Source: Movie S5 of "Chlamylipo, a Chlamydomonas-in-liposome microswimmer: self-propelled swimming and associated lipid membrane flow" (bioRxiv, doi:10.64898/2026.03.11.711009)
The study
The authors encapsulate living Chlamydomonas cells in giant lipid vesicles by a water-in-oil emulsion-transfer method, and study the behaviour of the vesicle, its membrane and the fluid on either side.

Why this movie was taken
To view the liposome membrane together with the enclosed cell at high speed. One liposome is shown in a single greyscale panel. Dark-field illumination shows the cell body and flagella; fluorescent phospholipid (the standard mix is DOPC with about 1% ATTO 488-DOPE) shows the membrane. Both signals are in the same grey image, so they are not separated by colour. Recorded at 600 fps with a 40x objective and said to be played at 1/20 speed; the file holds 1800 frames. No clock or scale bar is visible in the first and last frames. The strain is not stated for this movie.

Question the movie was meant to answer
Does the shape or position of the liposome change over time with the cell inside, and is any change related to the activity of the flagella?

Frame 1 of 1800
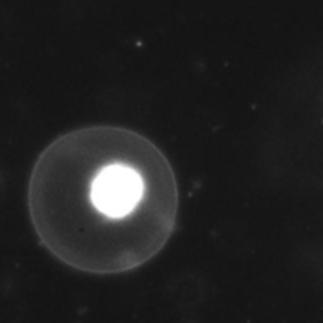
A single Chlamydomonas cell sits in a water-filled compartment bounded by a phospholipid membrane, so any push from its flagella must reach the outside through the enclosed fluid or by direct contact with the membrane. In free cells, dynein motors bend two anterior flagella, usually in a breaststroke at about 50 beats per second that pulls the cell forward. A fluid lipid bilayer bends and flows in its own plane easily but resists stretching, so flagella can deform it only if the vesicle has spare area; a taut sphere would resist. The beat might also drive lipid flow and shift the whole vesicle, and the movie tests whether shape or position follows flagellar activity.

At this moment the membrane shows little sign of deformation: its labelled lipid traces a smooth, nearly circular outline with no sharp protrusion, which fits a tense vesicle or one between pushes. The cell body, saturated by scattered light, lies slightly off centre and clear of the outline in this view, though it could touch the membrane above or below the focal plane. The vesicle is nearly three cell diameters wide, roughly 25 µm if the cell is a typical 8–10 µm. Hazy patches near the membrane could be lipid aggregates, out-of-focus membrane, or, for the one that spills across the outline, a blurred flagellum. I cannot resolve the flagella, so whether they are beating remains open.

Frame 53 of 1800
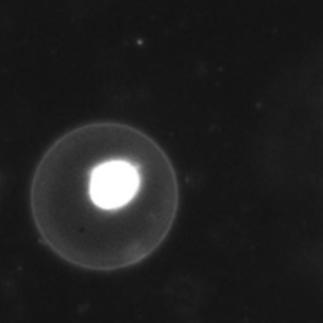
The flagella are beating, and each stroke pushes the membrane outward by direct contact. If each file frame is one camera frame (1/600 s), about 87 ms have passed, and five tents have risen and collapsed, one every 12 frames or so, or 20 ms. That is an ordinary beat rate of about 50 per second. In the clearest cycles, a hooked flagellum unfolds at the anterior end and straightens until its tip draws the membrane into a point; then it sweeps aside or shortens to a stub as the outline rounds up. In the first cycles the membrane also flattens beside the anterior end. It is round again now.

Dynein-driven bending probably supplies the push, and membrane tension restores the sphere when the tip withdraws. The vesicle therefore has some spare area and is no taut sphere. The tent site moves about 55° around the vesicle over these strokes, so the cell is also turning. Only one flagellum is clear; its partner may overlap it or lie out of focus. The vesicle shifts about 0.4 µm, no more than outside particles, one of which moves about 2 µm beside the membrane, so drift, Brownian motion or local flow could explain the shift.

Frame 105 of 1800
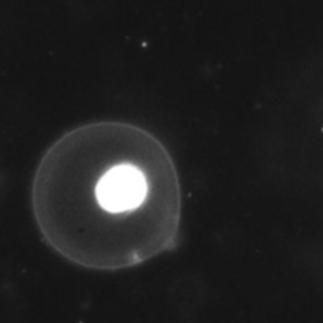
The cell keeps pushing on its membrane once per beat, and the push site moves on round the vesicle. Four or five more tents rise about 20 ms apart. In each cycle the flagellum first shows as a short stub or hook, then reaches the membrane and raises a point, and the outline rounds up before the next. The tents move a further 70° or so in the same direction as before, and in the later strokes the flagellum also sweeps back alongside the cell. A tent stands now, with no flagellum clearly resolved inside it.

This stroke-by-stroke repeat ties shape change firmly to the beat. A steady change of tent site over several strokes is better explained by the cell turning than by one long flagellar sweep, although both flagella may contribute while they overlap.

Averaged over the beat, the cell body shifts about 2 µm toward this side, and the vesicle only about 0.5 µm. An outside particle beside the membrane first continues the other way, then moves about 3 µm along the membrane in the direction of the tents' shift, farther than distant particles. Local flow driven by the deforming membrane may carry it. The vesicle's own shift is still indistinguishable from drift.

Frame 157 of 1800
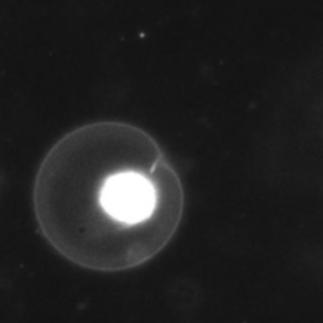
The cell is using both flagella, and the membrane is drawn inward as well as pushed outward within each stroke. In two successive strokes a streak runs from the cell to the membrane on each of two opposite sides, the two flagella spread apart. This favours both pushing over one sweeping round.

In the next two strokes a protrusion stands out on one side, and about 5 ms later the membrane at that place is creased inward, with a short, straight flagellar segment meeting the crease. The order, protrusion then crease, fits the late effective stroke, when the flagellum bends back toward the cell and drags the contacted membrane with it. Fluid drawn in behind the flagellum may add to the pull. The crease then relaxes to a flattened patch and a rounder outline, so it lasts only part of a beat.

The cell body shifts roughly 1.5 µm when averaged over the beat, the vesicle about 0.2 µm. Outside particles move up to about 1.3 µm in different directions, which is near what Brownian motion gives them in this time, so they reveal no common drift.

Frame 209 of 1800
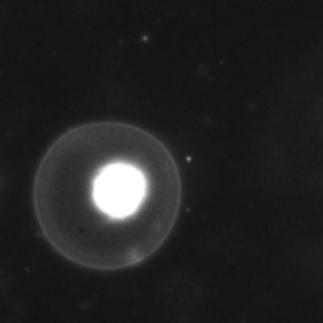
With each of the next strokes the flagella reach well beyond the round membrane outline and then withdraw, and the vesicle recovers each time. After the crease relaxes, blurred protrusions extend up to about 4 µm past the outline about every 20 ms. Roughly 5 ms after each, a sharper streak joins the cell to the membrane and the outline is nipped in or dented around it. This is probably a flagellum in a narrow sleeve of stretched-out membrane; a puncture is less likely, since the vesicle stays the same size. The site again moves round the vesicle from stroke to stroke.

The cell body's outline grows rounder, and by the end no flagellum is resolved, so the anterior end is probably tilting out of the focal plane. The same side still flattens and rounds up, perhaps from an unseen stroke.

A bright dot appears at the tip of one streak and stays after it withdraws: an outside particle, shed lipid, or the end of an invisible tether. It shifts by a few tenths of a micrometre between views, as expected if the membrane moves the nearby outside fluid. The cell body moves back about 2 µm from that side; the vesicle barely shifts.

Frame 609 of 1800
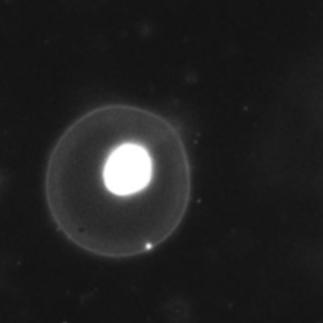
Both flagella push on the membrane stroke after stroke, the cell slowly turns as it beats, and the vesicle has now clearly moved. When both flagella lie in view, one beat runs as follows: they curl into paired loops at the narrow anterior end, each raises its own tent with a dip in the membrane between them, the tents travel apart to the two sides, and the flagella fold back along the cell as the membrane is drawn in. The loops fit the recovery stroke and the travelling tents the effective stroke, so the hook is a normal bend rather than buckling. The whole sequence takes about 20 ms and some 35 beats fit in this interval.

The view changes slowly between such paired tents and single tents that sweep round the outline. This fits a cell rolling about its long axis, so that its two flagella alternately lie side by side and overlap. The outline rounds up between pushes, so the vesicle retains its spare area.

The vesicle has shifted about 3 µm, largely carrying the cell with it, toward the side the anterior end faces. Outside particles move less or in other directions, so uniform drift is not enough; flagellar propulsion transmitted through the deforming membrane is plausible. A lipid aggregate, probably the earlier hazy patch now in focus, stays within about 10° of its place on the rim, so the vesicle shows little in-plane rotation.

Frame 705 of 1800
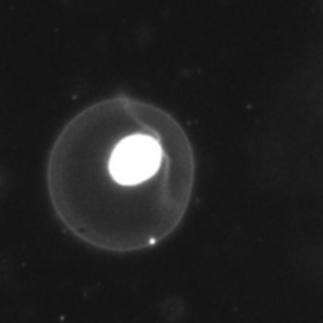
Flagellar strokes turn the cell as well as deform its membrane. About eight beats pass. In the first, a flagellum reaches sideways to the membrane on one side and then on the other, as if the two are spread but seldom in focus together. In the middle beats a single straight flagellum, or an overlapping pair, draws the front of the membrane into a cone, and only a stub remains as it rounds up. In the last two, both flagella form loops at the anterior end, raise separate tents and spread; now one meets the membrane and blurs just beyond the outline, while the other runs back along the cell. This is a breaststroke in a tight space, and the change from single to paired views fits slow rolling.

As the flagella spread, the anterior end swings about 25° toward the second flagellum's side, within about 25 ms, or two beats. Bracing one flagellum on the membrane could produce that torque, though unequal strokes or a wobbling roll axis would too.

The vesicle has advanced about 0.9 µm further on the anterior side. Outside particles move in different directions, so they show no shared drift that would account for it. The rim aggregate slips a few degrees along the outline, hinting at lipid flow or rocking.

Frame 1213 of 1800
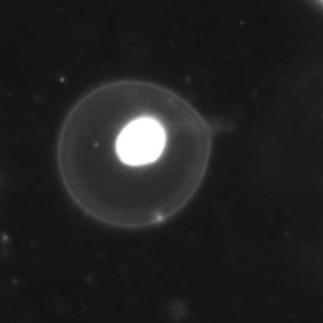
The cell repeatedly drives its flagella well beyond the round vesicle outline, and the vesicle keeps travelling. Some 44 beats pass. When both flagella lie in view they fold into paired loops at the anterior end, bulge the membrane broadly, then spread in two protrusions to opposite sides and bend back. When they overlap, a single straight line extends about 5 µm outside, its tip sometimes hooked and the membrane drawn into a cone at its base. That base and the unchanged vesicle size strengthen the case for a stretched lipid sleeve over a puncture, though the sleeve itself is unresolved.

Paired and single views alternate slowly, as expected of a rolling cell, and the anterior end swings with the same slow rhythm. The largest swing is about 60° and takes roughly 0.12 s, about six beats, so it is spread over many strokes. The rim aggregate rocks only a few degrees, so the cell turns within the vesicle without dragging the membrane round in this plane. A blurred protrusion now points along the new direction.

The vesicle has advanced about 4 µm, carrying the cell, while a distant hazy patch moved about 1 µm, largely the other way. Sleeved flagella may push directly on outside fluid, which would explain this propulsion.

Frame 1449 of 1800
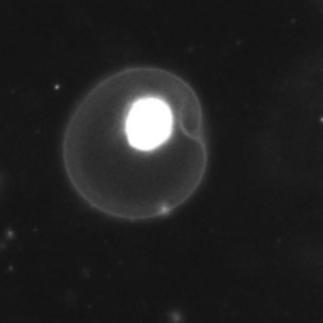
The cell keeps deforming its vesicle once per beat through about twenty strokes, and the vesicle continues to advance. Over roughly one slow roll cycle, the flagella first appear spread to opposite sides, then as one tightly hooked or straight line that pulls the membrane into a corner, then as a pair that loops, tents the membrane in two places and spreads with one flagellum slanting back, and at last as a single line reaching beyond the outline. The outline is round when no flagellum is extended, so its recovery persists.

Now a curved line runs inward from a notch in the outline. A few milliseconds earlier a flagellum crossed the membrane at that place into a protrusion, so the line is most likely that flagellum bending back at the end of its effective stroke and drawing the membrane in with it. The same inward bend appeared one beat before.

The vesicle has moved about 1.7 µm, roughly along the cell's anterior side, while the distant hazy patch went about 1.4 µm nearly the opposite way, which argues against uniform drift. Averaged over the beat, the cell travels about as far as the vesicle; each stroke also rocks it back and forth by well over 1 µm. The anterior end has swung back toward its mean direction, so the cell rocks within a vesicle that barely rotates.

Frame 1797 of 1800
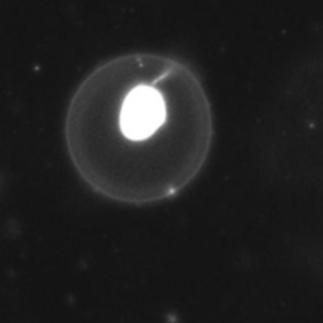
The flagella keep passing from folded recovery to extension, about 30 times in this interval, and the membrane follows each phase. When both are in view they curl into hairpin loops at the anterior end, bulging the membrane broadly while it flattens and dents to one side; within about 10 ms both extend and draw out separate protrusions to the two sides. In the last beats a straight flagellum or overlapping pair draws a cone beyond the outline. It then leans aside as the vesicle rounds up.

The cell's long axis swings by nearly 60° and partly back, while the rim aggregate barely turns. A smaller dot inside the vesicle crosses in front of the anterior end by several µm in the same sense as the swing and partly returns, probably carried by local enclosed-fluid or lipid flow.

The vesicle advances another 2.7 µm on the anterior side, with the cell. Outside particles move in various directions, one farther than the vesicle, as small Brownian particles do, so uniform drift cannot explain the travel. Shape change therefore tracks flagellar posture closely; propulsion through the deforming membrane remains the likely cause of travel.

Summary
The cell's two anterior flagella push on the phospholipid membrane from inside once per beat, and membrane tension rounds it up between pushes. Each beat runs from loops at the anterior end, through tents at the front that move to the sides, to flagella drawn back with the membrane creased inward, and then a round outline (clear at 502–511, 1033–1051 and 1732–1750). Protrusions reach about 5 µm beyond the outline, probably flagella in a stretched lipid sleeve. The vesicle travels about 13 µm overall, assuming a 25 µm diameter, without lasting change in size or shape.

Cell position and membrane shape both oscillate every 11.6 file frames. At one camera frame per file frame (1/600 s, 3 s in all) this is 52 beats per second, the ordinary rate, so that timing is very likely right. About 155 strokes are shown, and the vesicle averages 4.5 µm per second, or 0.09 µm per stroke.

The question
Yes for shape, and largely yes for position. Deformation rises and falls at the beat frequency and follows flagellar posture: single tents from the first strokes, paired tents from about 490, creases as flagella fold back, and a round outline between. The vesicle moves about 4 µm by 609, 5 µm more by 1213 and 4 µm more by 1797, mostly toward the cell's anterior side. Its rear rim, far from the tents, also steps forward and back by almost 0.2 µm in each beat, going forward as the cell body does. Twenty-two tracked outside particles wander like Brownian particles, and their mean drift, under 1 µm per second, is much smaller than the vesicle's travel. In the same study's liposome with a paralysed pf18 mutant, the cell shifted only about 0.25 µm during the recording. Propulsion by the strokes is therefore the best explanation, though that control is a different liposome and this movie has no moment with stopped flagella.

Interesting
1. The cell wobbles every 207 file frames, about 18 beats or 2.9 times per second, through the whole movie. Spread flagella come into view about twice per wobble, as expected if the cell rolls about its long axis once per wobble. Free Chlamydomonas rolls at 1–2 Hz because its beat is not quite planar (PMC7617974), so the roll here may be faster. Fairly sure of rolling, not of its sense. Track the eyespot with the beat.

2. The protrusion at 1213 ends about 13 µm from the cell body, close to a full flagellar length, while the vesicle keeps its size. A lipid sleeve would let flagella work on outside fluid, and several outside particles near the vesicle jiggle by about 0.1–0.3 µm at the beat frequency. E. coli in vesicles propel them through flagella wrapped in membrane tubes (PMC9407364), so the principle has a precedent. Fairly sure of a sleeve, less of its share in propulsion. Image lipid separately, test for dye leakage and vary osmotic tension.

3. The rim aggregate stays within roughly 10° of its place while the cell's axis swings by 60° or more, and rocks a few degrees in time with the wobble. The fluid inside may transmit little net torque, or the aggregate may sit where lipid flow is slow; the study describes four vortices of membrane flow in another of its movies. Moderately sure for in-plane rotation only. Track several membrane markers in three dimensions.

